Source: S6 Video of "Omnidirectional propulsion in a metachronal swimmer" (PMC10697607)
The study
The authors film freely swimming lobate ctenophores (comb jellies) with three synchronised orthogonal high-speed cameras, track them in 3D, and use a mathematical model to study how the beating of the ctene rows relates to swimming and turning.

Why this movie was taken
It is an example recording of one animal, used to look at ctene beating alongside body movement. Wild-collected B. vitrea, no external stimulus, 21–23°C. Greyscale, lit with collimated LEDs; no fluorescent marker. One view, no labels, clock or scale bar. The animal has eight rows of ctenes (paddles of bundled cilia, about 0.5 mm long) around a roughly spheroidal body averaging 7.8 mm long. The paper calls swimming with the lobes in front "forward" and with the apical organ in front "backward". The cameras ran at 600 frames per second over a volume of about 30 mm per side; whether this file keeps every recorded frame is not stated, so its real duration is unsure.

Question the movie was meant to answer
How does the animal travel through the field, and what do its ctenes do during that time?

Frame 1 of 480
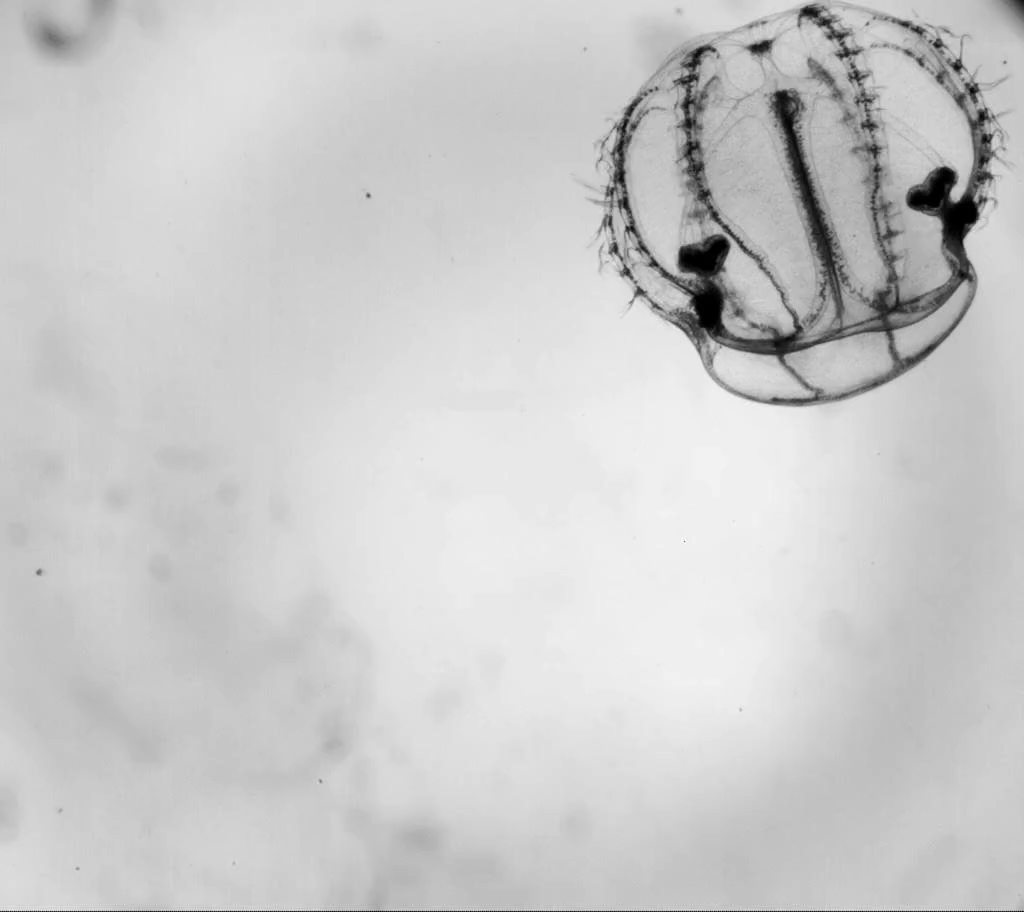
The ctenophore rows itself through water with cilia: each ctene is a paddle of thousands of cilia beating together, and the ctenes of eight rows run along the body from near the apical organ toward the mouth. In ctenophores generally, the apical organ senses tilt with a statolith and paces the rows through ciliated grooves. Beats then pass from ctene to neighbouring ctene as metachronal waves, largely by hydrodynamic coupling. Thrust depends on beat frequency, amplitude and power-stroke direction, and differences between rows can turn the body. The recording probes how that beating relates to the animal's path.

Here the transparent animal has its apical organ uppermost, as a small dark spot between the row ends, and its lobes lowermost, rounded and apparently held close. The dark central strand is probably the pharynx, and the dense paired bodies near the oral end are probably tentacle bulbs with associated tissue. On the flank rows, ctenes stand out at differing angles, some splayed and some folded toward the body, as expected if paddles are caught at different beat phases. The rows therefore look active, but one frame cannot establish beat frequency, wave direction, or whether the animal is swimming forward, backward or turning.

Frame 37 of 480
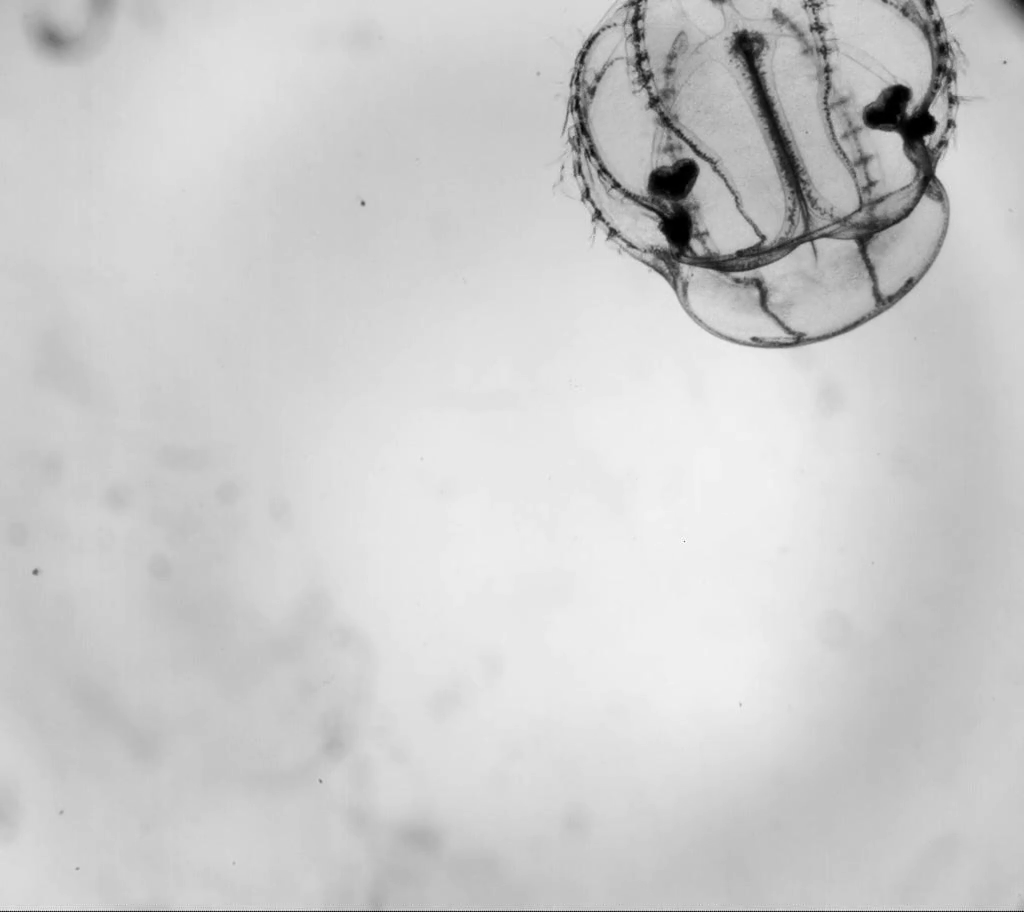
The ctenophore is moving backward in the paper's sense, apical organ first and lobes trailing. It covers roughly a fifth of a body length, and its aboral end leaves the view. Suspended particles barely shift, so the animal is moving through the water, not being carried by a current. Its flank ctenes show how: on both flanks they recover as hooks with the tips trailing toward the mouth and extend between recoveries. A ctene folds in recovery with its tip trailing, so power strokes there sweep toward the mouth, reversed from those known for lobes-first swimming in ctenophores. On the leading flank, ctenes nearer the mouth beat first and the wave runs toward the apical organ. Ctenophore waves are known to run against the power stroke [PMC7576154], which agrees.

Progress slows late in the interval although beating keeps its rhythm of a little under four frames. The body turns by only a few degrees in this view. The pharynx also looks slightly shorter while the lobe region extends farther past the oral rim, suggesting a tilt out of the view plane, with some lobe extension possible. Such a turn could come from unequal thrust among rows.

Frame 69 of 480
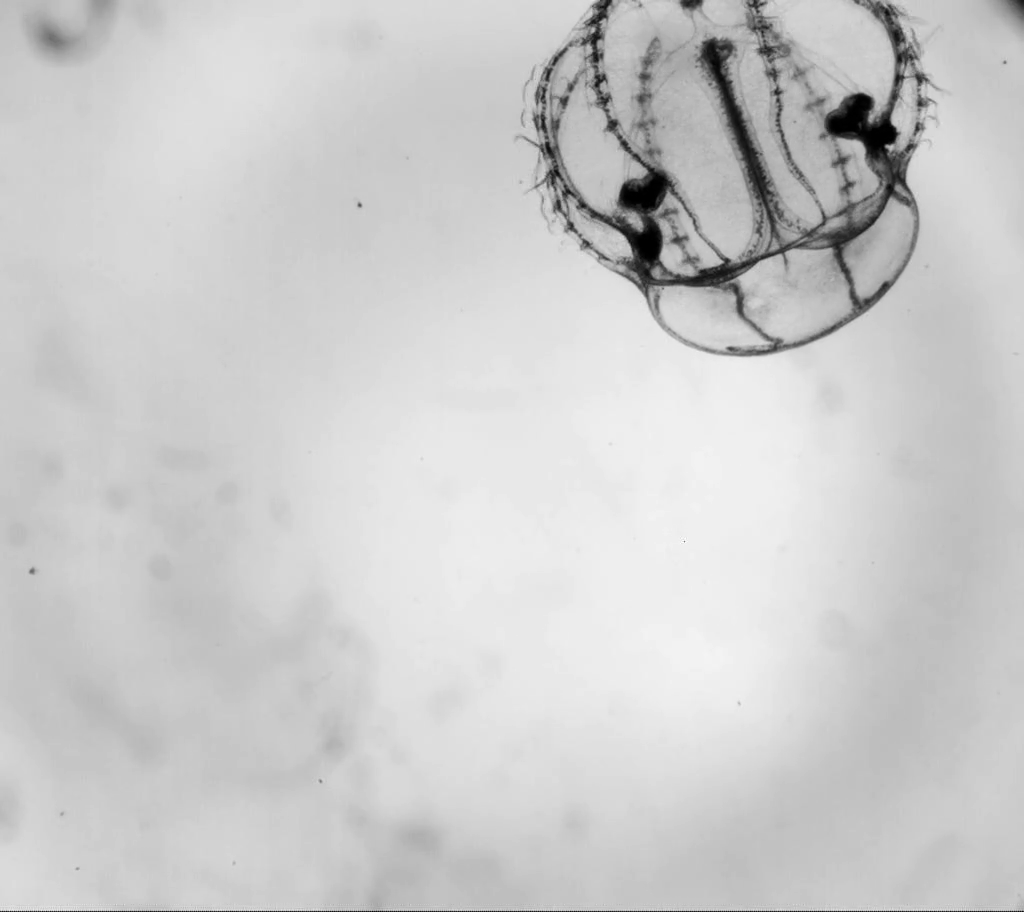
The ctenophore has stopped its apical-first advance and is now sliding sideways, at right angles to its tilted axis. It shifts steadily by roughly a tenth of a body length with almost no axial gain either way, and the apical organ comes back just inside the view. Suspended particles move far less, so a bulk current is unlikely to explain this.

The body also rolls around its oral-aboral axis: the sharper comb rows slide one way across the pharynx and tentacle bulbs, while the blurrier rows, probably on the far side, slide the other way. Its tilt in this view barely changes.

The ctenes have not shut down or reversed on the leading flank, where recovering paddles still hook with their tips toward the mouth. That flank therefore keeps pushing water mouthward even though the advance has ended. Rows facing toward or away from the camera may oppose it, travel may have turned along the viewing axis, or something outside the view may be holding the apical end; the frames cannot choose between these. Unequal thrust among rows is the likely source of the sideways force and roll.

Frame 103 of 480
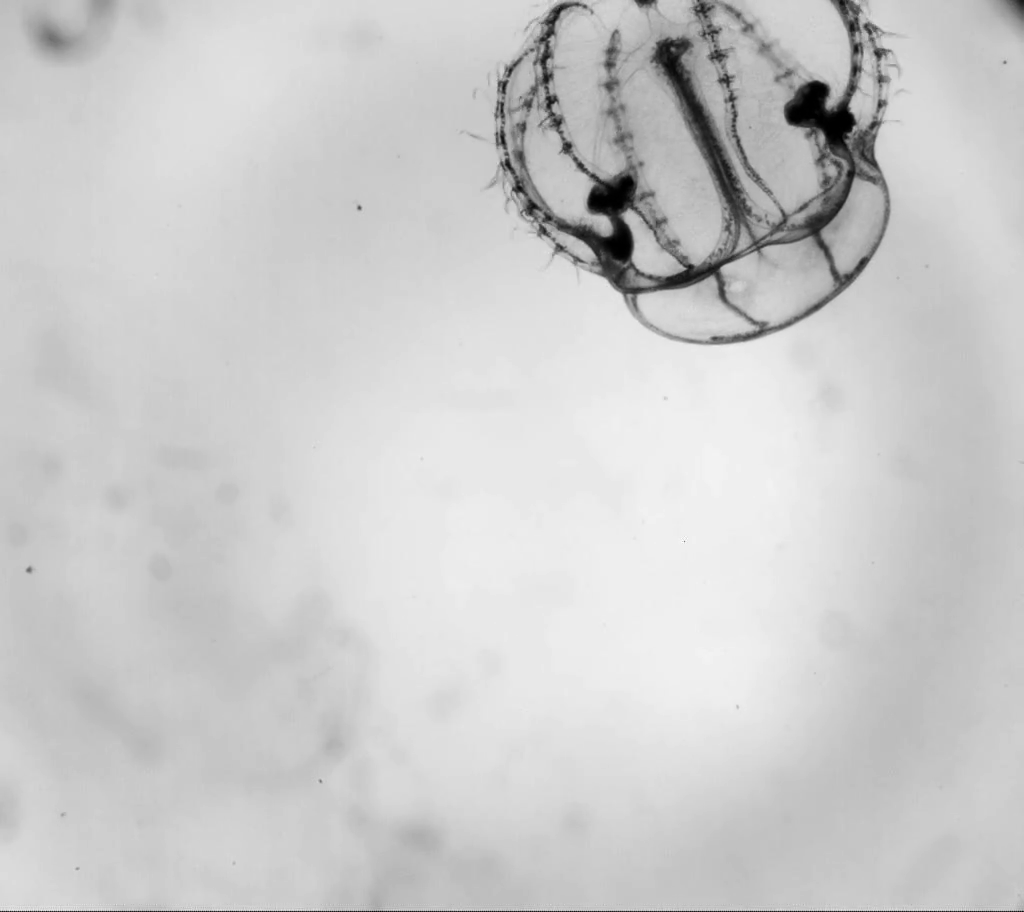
The ctenophore keeps sliding sideways while its apical end swings toward the leading flank, tilting the body about 5° further in this view. It also continues to roll: a sharp comb row that crossed the tentacle bulb on that flank now lies beside it. The apical organ sits at the view's edge.

The ctenes are probably still pushing water toward the mouth, at least on the leading flank. A speck beside that flank is carried obliquely past the lobes, covering nearly half a body length at a steady pace while distant particles barely move. That favors power strokes toward the mouth and weakens stroke reversal or simple coasting there, though one particle cannot show each row's stroke. The tilt would then suggest stronger net thrust on the opposite flank, steering the body.

The lobes extend less past the oral rim, so the out-of-plane tilt is probably easing, although slight lobe retraction could look similar.

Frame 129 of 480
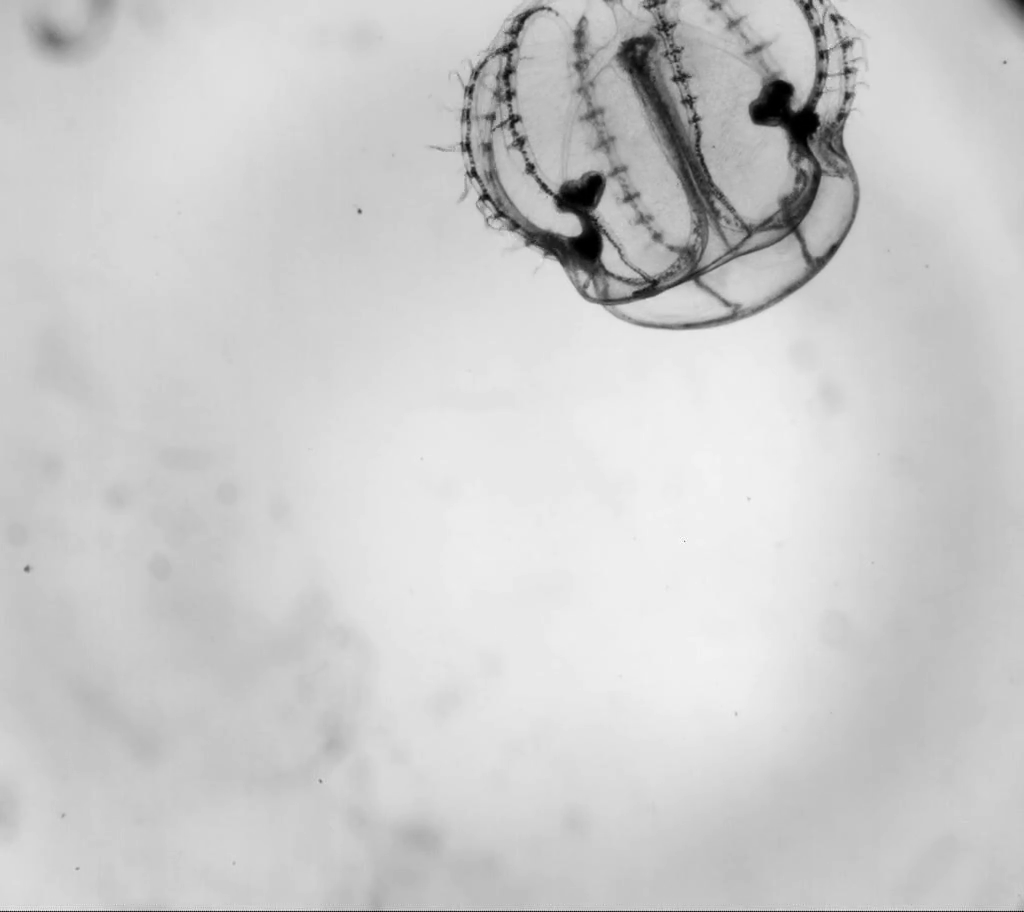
The ctenophore keeps sliding sideways and rolling, but its in-view steering has nearly stopped. Its body moves about another tenth of a body length toward the same flank, while the pharynx and the line between the tentacle bulbs change angle by only about a degree. Turning torque in this plane has therefore probably fallen close to balance with drag. Roll persists: the sharp row beside the pharynx moves closer to it, the blurred far-side rows shift the opposite way, and the bulbs appear slightly closer together.

The speck beyond the lobes still travels obliquely away from the animal, over about a third of a body length, but slows by roughly a third. It probably rides a decaying wake from ctenes, moving orally and opposite to the animal's sideways drift, which fits momentum given to water. It cannot reveal which rows are pushing now. Flank ctenes still change posture, so rowing continues.

The lobes project still less past the oral rim, probably because out-of-plane tilt and roll continue; lobe retraction remains possible.

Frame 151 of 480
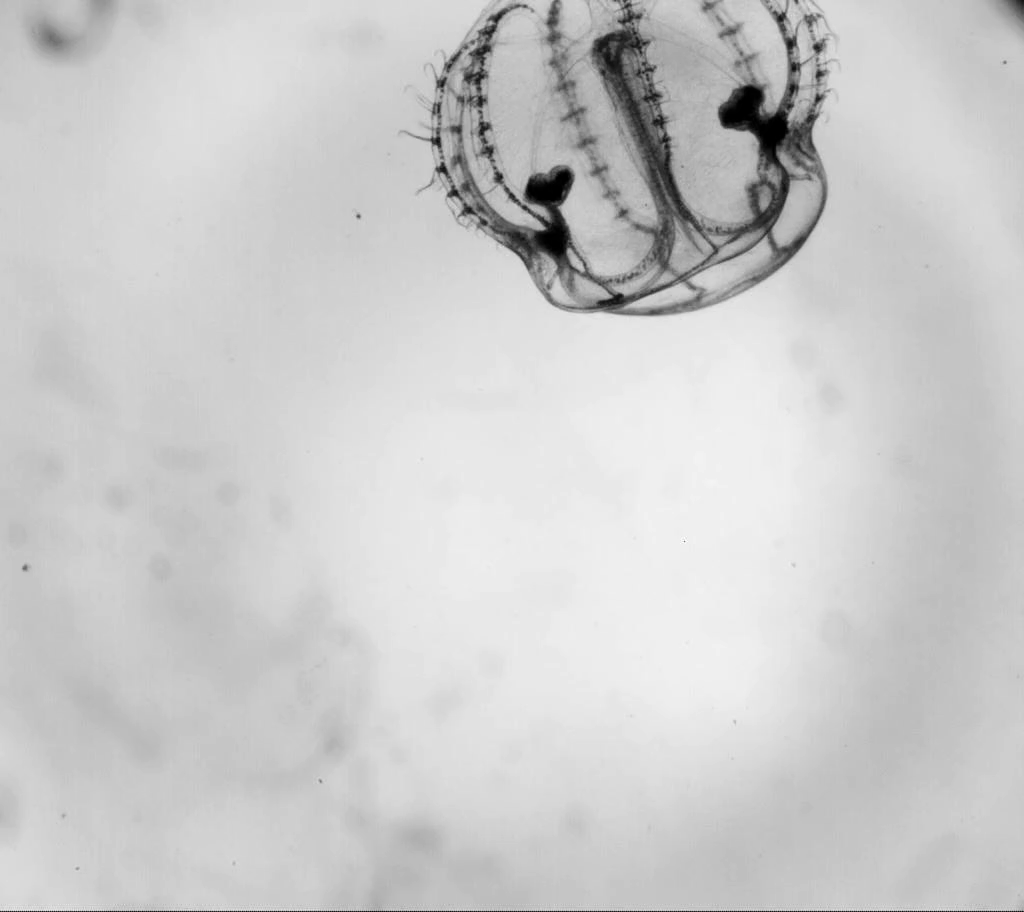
The ctenophore is still sliding sideways and rolling, but its steering in this view has begun to reverse. Its apical end swings back away from the leading flank by only about 1–2°, judged from both the pharynx and the line between the tentacle bulbs, undoing a small part of the earlier tilt. The ctene rows have probably shifted their thrust balance. With power strokes toward the mouth, relatively harder pushing on the leading flank would turn the body this way, although roll combined with out-of-plane tilt could mimic so small a change.

The body drifts at a steady pace, a little under a tenth of its length, with almost no axial progress. Roll brings the sharp row up against the pharynx and opens a curled loop, perhaps an auricle or canal, to view beside the opposite bulb. The lobes also project less past the oral rim, consistent with continued out-of-plane rotation.

Leading-flank ctenes alternate between outstretched paddles and hooks whose tips trail toward the mouth, so mouthward power strokes continue there. The wake speck slows by roughly another third, supporting decaying flow from earlier strokes.

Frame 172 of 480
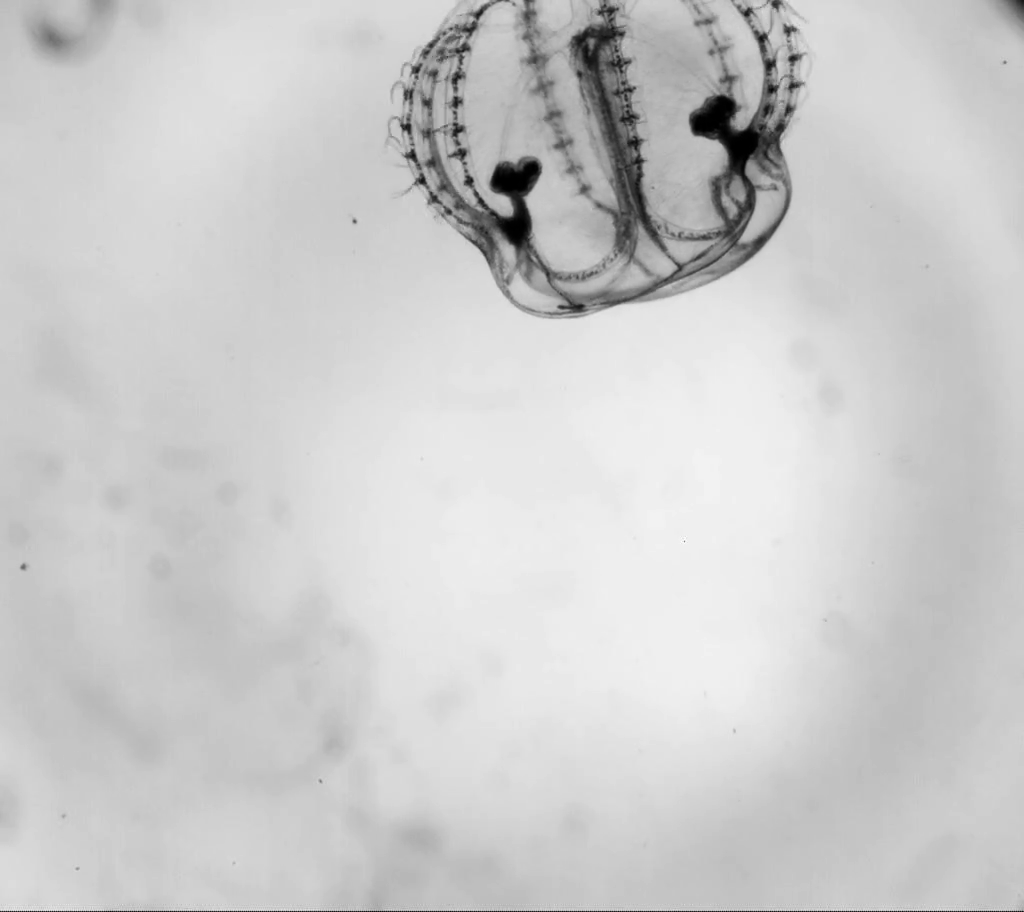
The ctenophore keeps turning its apical end away from the leading flank, and faster than before. The pharynx and the line between the tentacle bulbs both rotate by about 4°. That agreement, with bulb spacing almost unchanged, favors a real turn in this view over an illusion from roll or tilt. Stronger mouthward thrust from the leading-flank rows would explain it, but not through faster beating: the leading flank beats about once every 3.7 frames and the trailing flank, if anything, slightly faster. Stroke amplitude or the rows facing the camera are likelier causes.

The body still slides sideways by nearly a tenth of its length with little axial progress, so the rows redirect the animal more than they propel it along its axis. Roll seems slower: the sharp row stays beside the pharynx, while the blurred far-side rows shift only slightly. The lobe rims overlap more and the curled loop opens wider, so some out-of-plane rotation probably continues.

Leading-flank ctenes pass from outstretched to hooked, tips trailing toward the mouth, which is the recovery of a mouthward power stroke. Ctenes nearer the mouth move first, so the metachronal wave runs toward the apical organ, against the power stroke as in other ctenophores [PMC7576154].

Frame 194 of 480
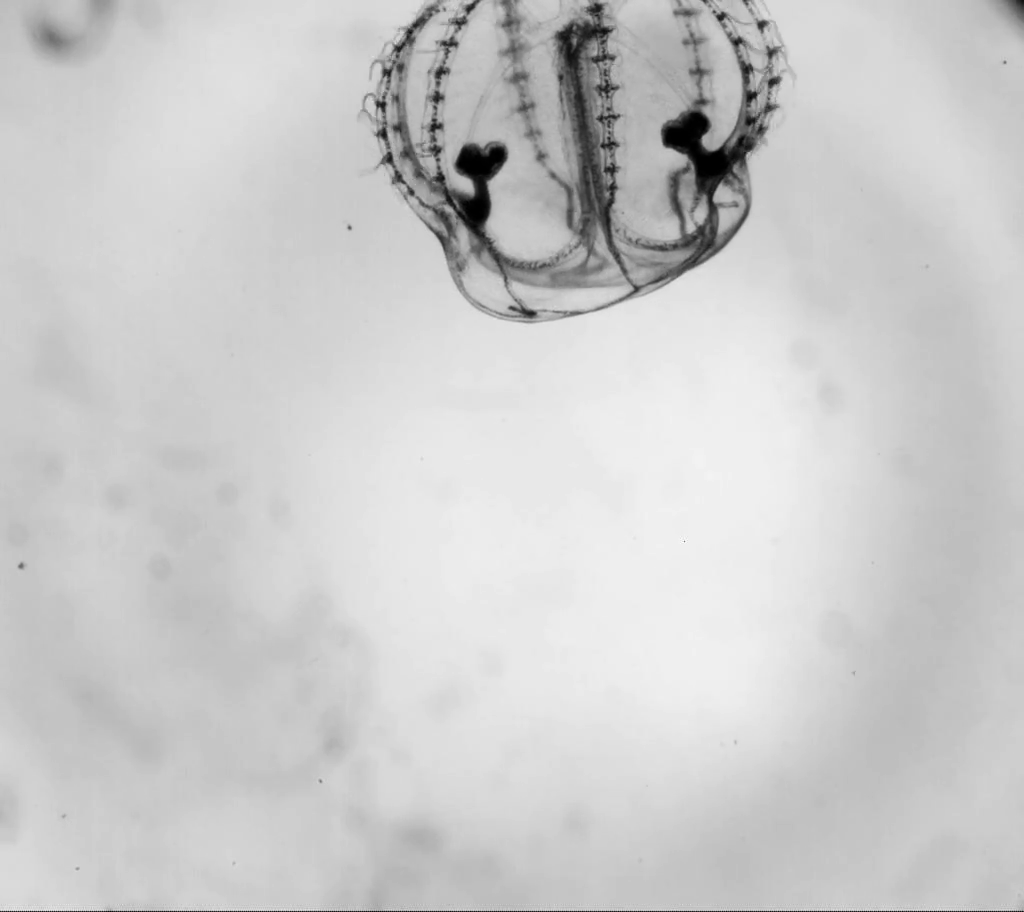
The ctenophore is still steering its apical end away from the leading flank, and the turn is quickening with no sign of braking. The line between the tentacle bulbs and the pharynx each turn about 7°, so most of this is a real rotation in the view. That sustained rotation implies a continuing imbalance in thrust among the rows, since drag would oppose it, though leftover spin could contribute.

Out-of-plane tilt is clearer: the lobe rim no longer crosses its partner but projects farther below the bulb on the leading flank, while the other lobe's edge withdraws behind it. Slight lobe movement could add to this. Roll remains slow.

The body slides sideways by nearly another tenth of its length with almost no axial gain. Hooked and splayed ctenes persist on the leading flank, and the opposite flank also holds out splayed paddles, so both sides appear to be rowing. The wake speck still drifts away, more slowly, as earlier flow decays.

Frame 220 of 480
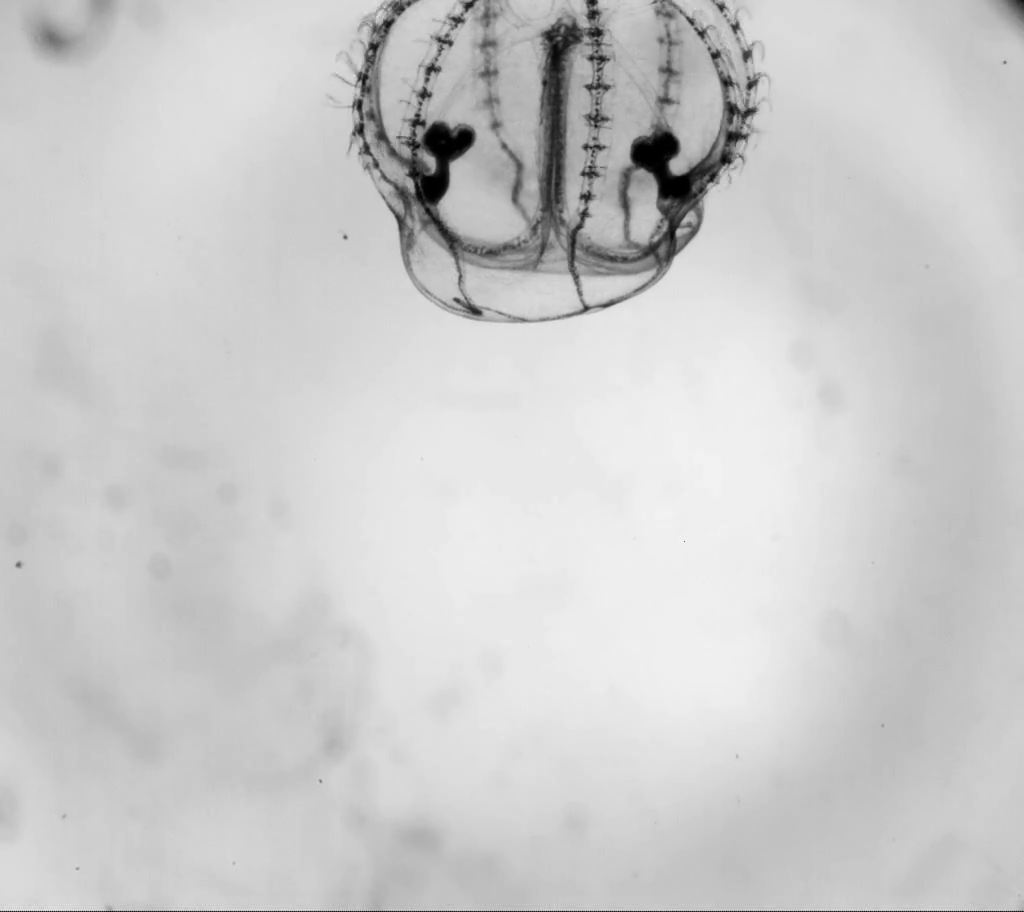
The ctenophore swings its body upright: the pharynx, whose apical end pointed toward the leading flank, now stands vertical in this view. The pharynx and the line between the bulbs rotate about 9–10° with bulb spacing unchanged, so this is mostly a real in-view turn, probably still driven by stronger thrust from the leading flank.

Roll appears to have reversed. The sharp row moves away from the pharynx toward the trailing flank, another slides back onto the leading-flank bulb, and the blurred rows shift the opposite way. The torque balance among rows has therefore probably changed about the body axis too.

Ctenes on both flanks go from hooked to widely splayed and back, and the hooks on both sides trail their tips toward the mouth. Both flanks are therefore rowing with mouthward power strokes, at nearly the same rate. A particle beside the leading flank creeps orally while distant ones barely move, which weakly supports this. Sideways drift continues at nearly a tenth of a body length, without axial gain. The lobe projects farther past the oral rim, through tilt or slight extension.

